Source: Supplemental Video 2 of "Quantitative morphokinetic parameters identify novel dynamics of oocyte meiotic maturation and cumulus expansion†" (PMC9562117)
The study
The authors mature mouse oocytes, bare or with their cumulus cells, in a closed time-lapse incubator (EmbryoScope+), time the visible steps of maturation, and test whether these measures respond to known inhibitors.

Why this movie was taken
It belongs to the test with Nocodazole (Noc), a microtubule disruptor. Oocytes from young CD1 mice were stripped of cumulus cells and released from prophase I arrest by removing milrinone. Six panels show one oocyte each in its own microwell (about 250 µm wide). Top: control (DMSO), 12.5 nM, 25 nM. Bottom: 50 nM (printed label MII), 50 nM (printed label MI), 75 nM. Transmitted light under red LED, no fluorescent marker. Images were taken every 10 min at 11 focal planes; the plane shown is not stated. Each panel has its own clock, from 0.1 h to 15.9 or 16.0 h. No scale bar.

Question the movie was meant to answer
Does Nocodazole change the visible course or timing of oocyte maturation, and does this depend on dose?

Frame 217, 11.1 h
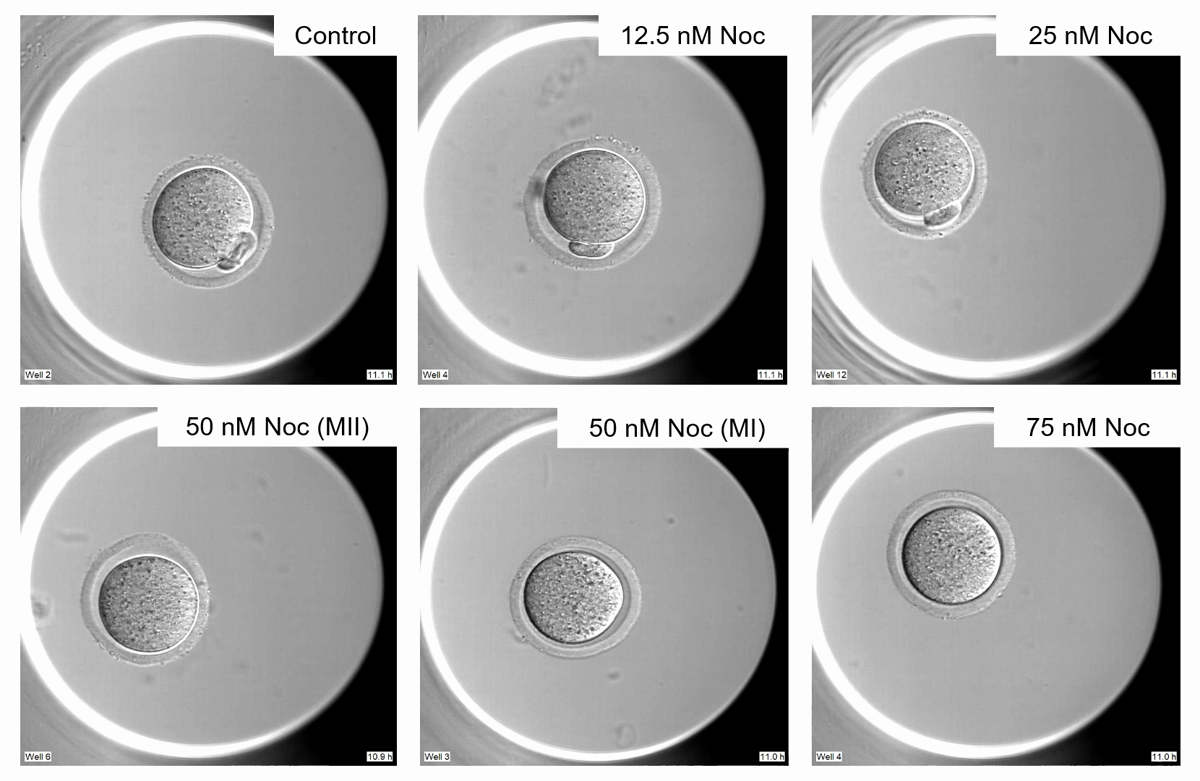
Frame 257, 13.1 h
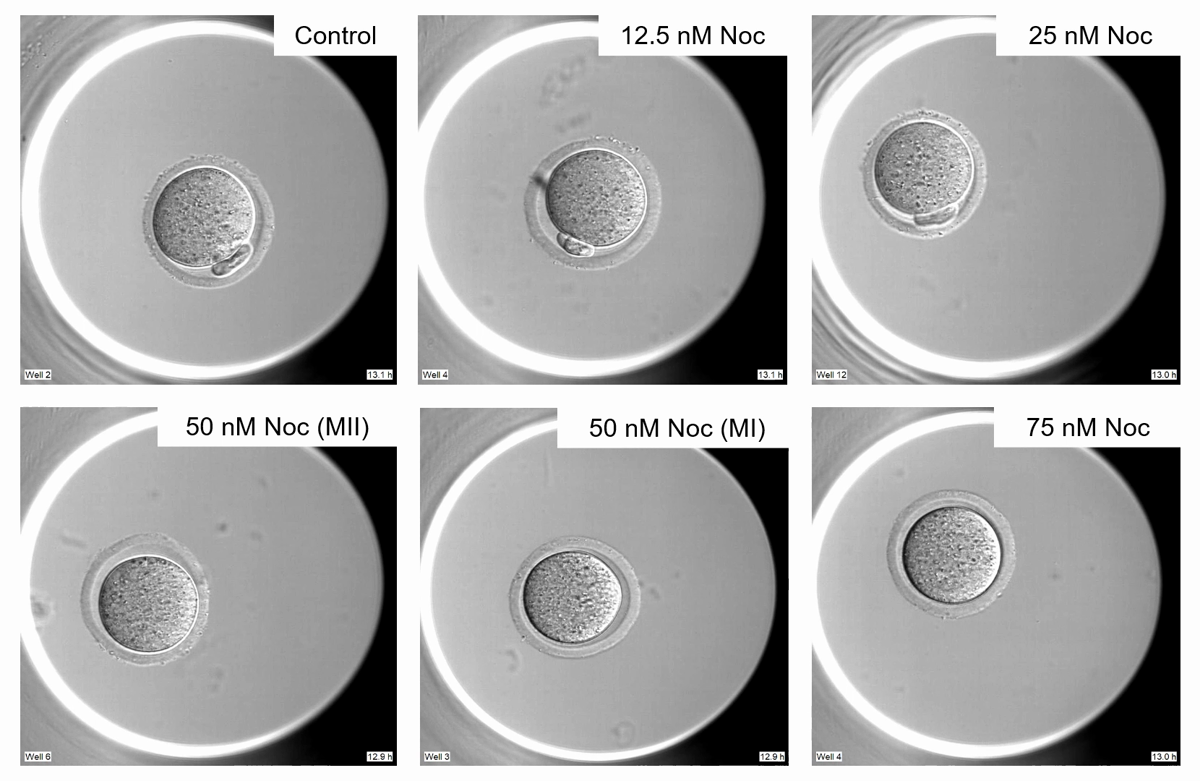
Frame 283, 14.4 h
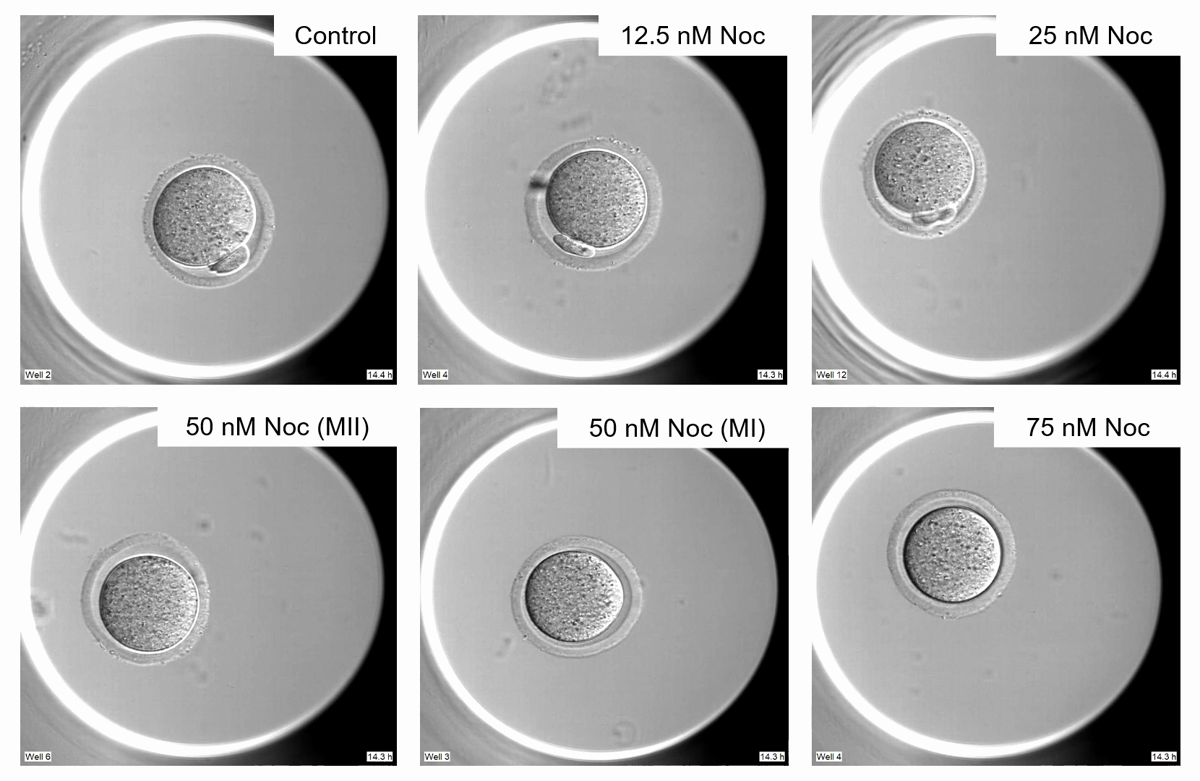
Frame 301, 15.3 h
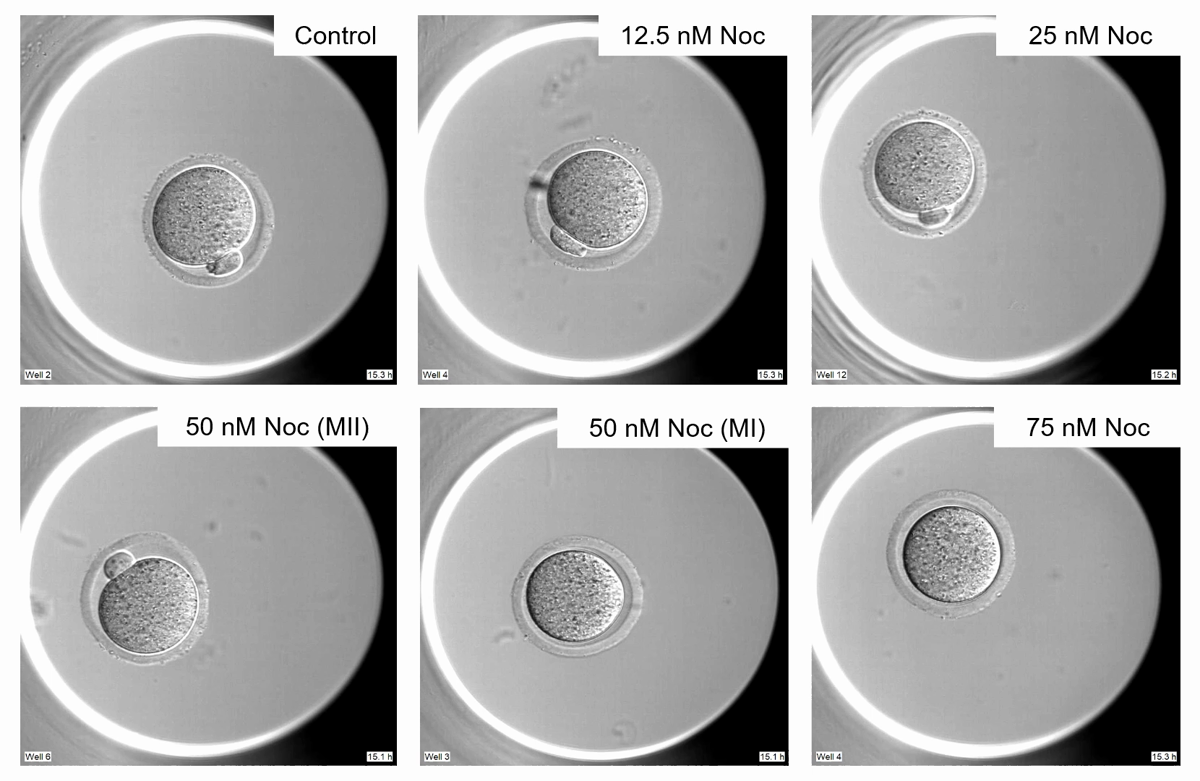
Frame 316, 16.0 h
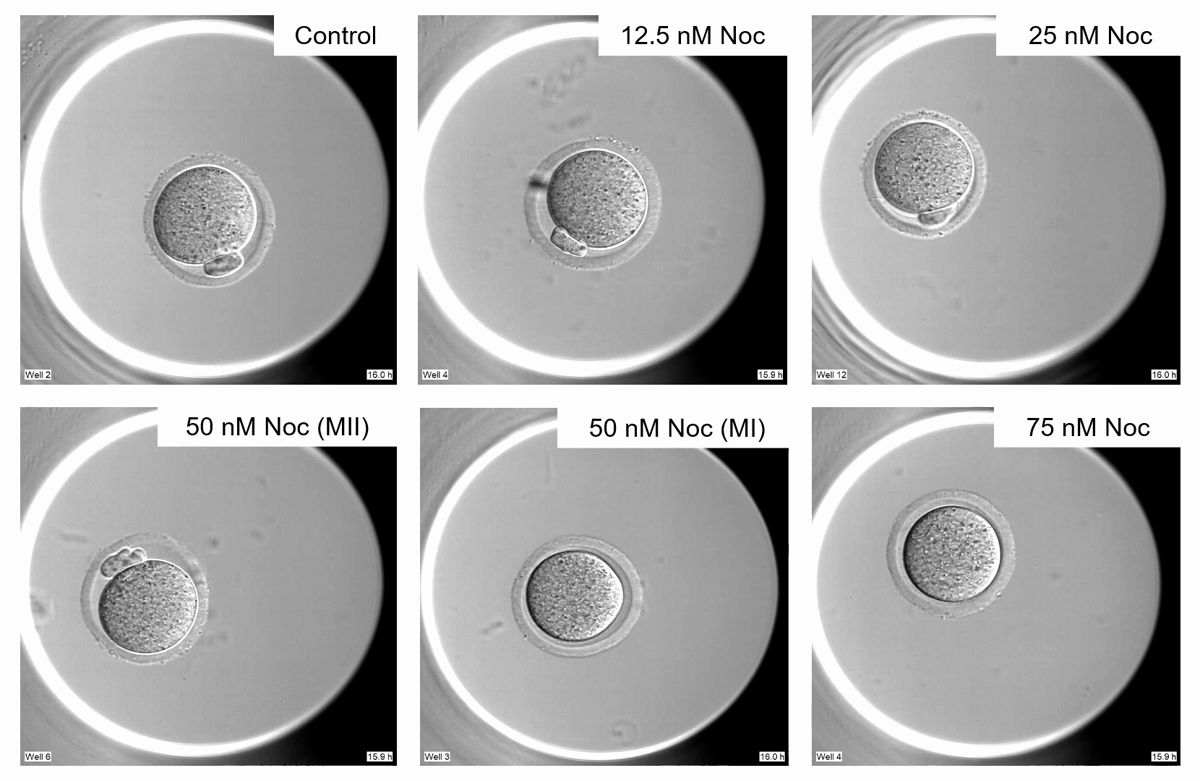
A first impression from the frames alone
The delayed division is smooth first and lobed later, the reverse of the on-time divisions. Seen: the cortex is smooth at 14.6 to 14.9 h. A rounded polar body with a narrow base is present at 15.1 h, and it becomes elongated and multilobed only by about 15.7 to 16.0 h. The control and the 12.5 and 25 nM oocytes do the opposite: ragged, partly clear lobes come first, and a compact body forms over roughly 0.5 to 1.5 h. Inference: after a hold of nearly 7 h, the cortex, spindle length or spindle position at anaphase may differ, so the body is pinched off with little blebbing and the small cell becomes unstable afterwards. A small spindle already at the cortex, or checkpoint slippage, could give this pattern. A short bleb phase could have fallen between the 10-min images, and only one oocyte shows it.

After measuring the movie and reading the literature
Drug-delayed egg buds smoothly, then goes lumpy
In the one drug-delayed mouse egg filmed while dividing, a smooth polar body appeared between two pictures and turned lumpy over the next 50 minutes, but untreated eggs can also start compact and turn lumpy, so a reversal caused by the drug or the delay is not shown.

The tests that would decide this claim cannot be run here: there is one delayed oocyte, one displayed plane, 12-min spacing, and no DNA or spindle label. The one shape measure I could try did not separate the groups.

A maturing mouse oocyte pushes half its chromosomes into a small polar body. The first reader noted that the late-dividing 50 nM nocodazole oocyte does so smoothly and lobes afterwards, the reverse of on-time oocytes.

The sequence itself is there, in 1 of 1 delayed oocyte. The cortex is smooth through 14.9 h. A dark, clean-edged dome is present at 15.1 h and a smooth oval at 15.3 h; a tiny bleb follows at 15.5 h, a second lobe at 15.7 h, and a lobed body at 15.9 h. These are five genuine images. In the same movie, 3 of 3 on-time oocytes start ragged or multi-part.

The contrast is not a rule. The large Video 1 control goes from smooth cortex at 8.5 h to a small body with one cleft at 8.7 h, an oval at 8.9 h, and lobes and fragments from 9.1 to 10.2 h. Thus 1 of 4 large on-time oocytes shows a similar order, and 2 of 8 small control wells seem to start rounded. Outline solidity fell at 50 nM from 0.97 to 0.89, but the control was also smoother in its first outline than in its next four, and the 12.5 nM oocyte did not become smoother. The earlier segmentation gave 50 nM lower values than 12.5 nM. Both methods were poor.

The paper reports the delay (14.89 h against 8.85 h), not the order of shapes. Its Supplementary Figure S5 shows both end states at 50 nM: one smooth polar body, and two fixed eggs with split or two-lobed polar bodies containing spindle and DNA. The nearest paper, from the same group, found whole spindles and chromosomes in the polar body in 35% of 50 nM eggs. In meiosis II, low-dose nocodazole gives small spindles and a protrusion pinched at its neck.

I commit to ordinary variation plus sparse sampling as most likely (about 50%), with a small spindle enclosed as a dome as the main rival (about 38%). Both are inference. What is left as new is only the shape order in one oocyte.

Decisive test: the authors' stored 11-plane stacks of all dividing 50 nM oocytes, scored blind for first shape and later splitting against matched controls and fixed spindle images. The claim fails if smooth starts are equally common in controls.

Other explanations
1. A small nocodazole-weakened spindle or chromosome mass at the cortex is enclosed as one dome, and the small cell later splits around its own spindle: about 38%. FOR: Supplementary Figure S5 has a 50 nM oocyte with one smooth dark polar body, and 2 of 2 pictured abnormal eggs with split or two-lobed polar bodies containing spindle and DNA; 35% of 50 nM eggs in the follow-up had lost spindle and chromosomes into the polar body; in MII eggs low-dose nocodazole shortened the spindle from 23.9 to 15.4 um and the protrusion was pinched at its neck. AGAINST: no label in this oocyte; evidence from meiosis II or fixed end states; the controls counted above.
2. Cortex changed by the long hold itself: about 8%. FOR: extrusion some 6 h late. AGAINST: no cortical measurement; drug and delay cannot be separated.
3. Viewing angle as the main cause: about 4%. FOR: the 25 nM body lies over the oocyte. AGAINST: control and 12.5 nM are side-on and still irregular.
Duplicate frames and display artefacts are rejected: changes fall at real image updates and persist.

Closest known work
Nearest: PMC11099657 (opened; passages, figures not seen). Same group, CD1 mice, incubator and 50 nM dose; delayed PB1; complete extrusion of spindle and chromosomes into the polar body in 35%. Differs: no time course of polar-body shape in the passages read.
PMC7162913 (opened; passages): low-dose nocodazole, small spindle, protrusion around unsegregated chromosomes, ring at its neck. Differs: second polar body, no long hold, no later lobing found.
PMC6168559 (opened; passages): meiosis I protrusion needs a spindle and Cdk1 inactivation; 10 uM nocodazole abolishes it. Differs: dose, no bleb order.
PMC7341875 (opened; passages): normal protrusion is moulded round the spindle. Differs: NAMPT depletion.
PMC3690527 (opened; passages): Cdc42 in polar-body protrusion; no matching shape sequence found.
PMC11989818 (search abstract only, not opened): human second polar bodies can fragment or ruffle.
Left as new: only the order smooth dome then lobes, in 1 delayed oocyte.

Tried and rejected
Circle fit and edge segmentation: wrong for most control and 12.5 nM frames, and its 50 nM values do not favour the claim. Watershed outlines: mixed, not decisive. Frame duplication or display artefact: rejected. A universal "ragged first" rule for on-time oocytes: rejected by the Video 1 control. Video 1 wells: too small for firm scoring. First crop missed the polar body.

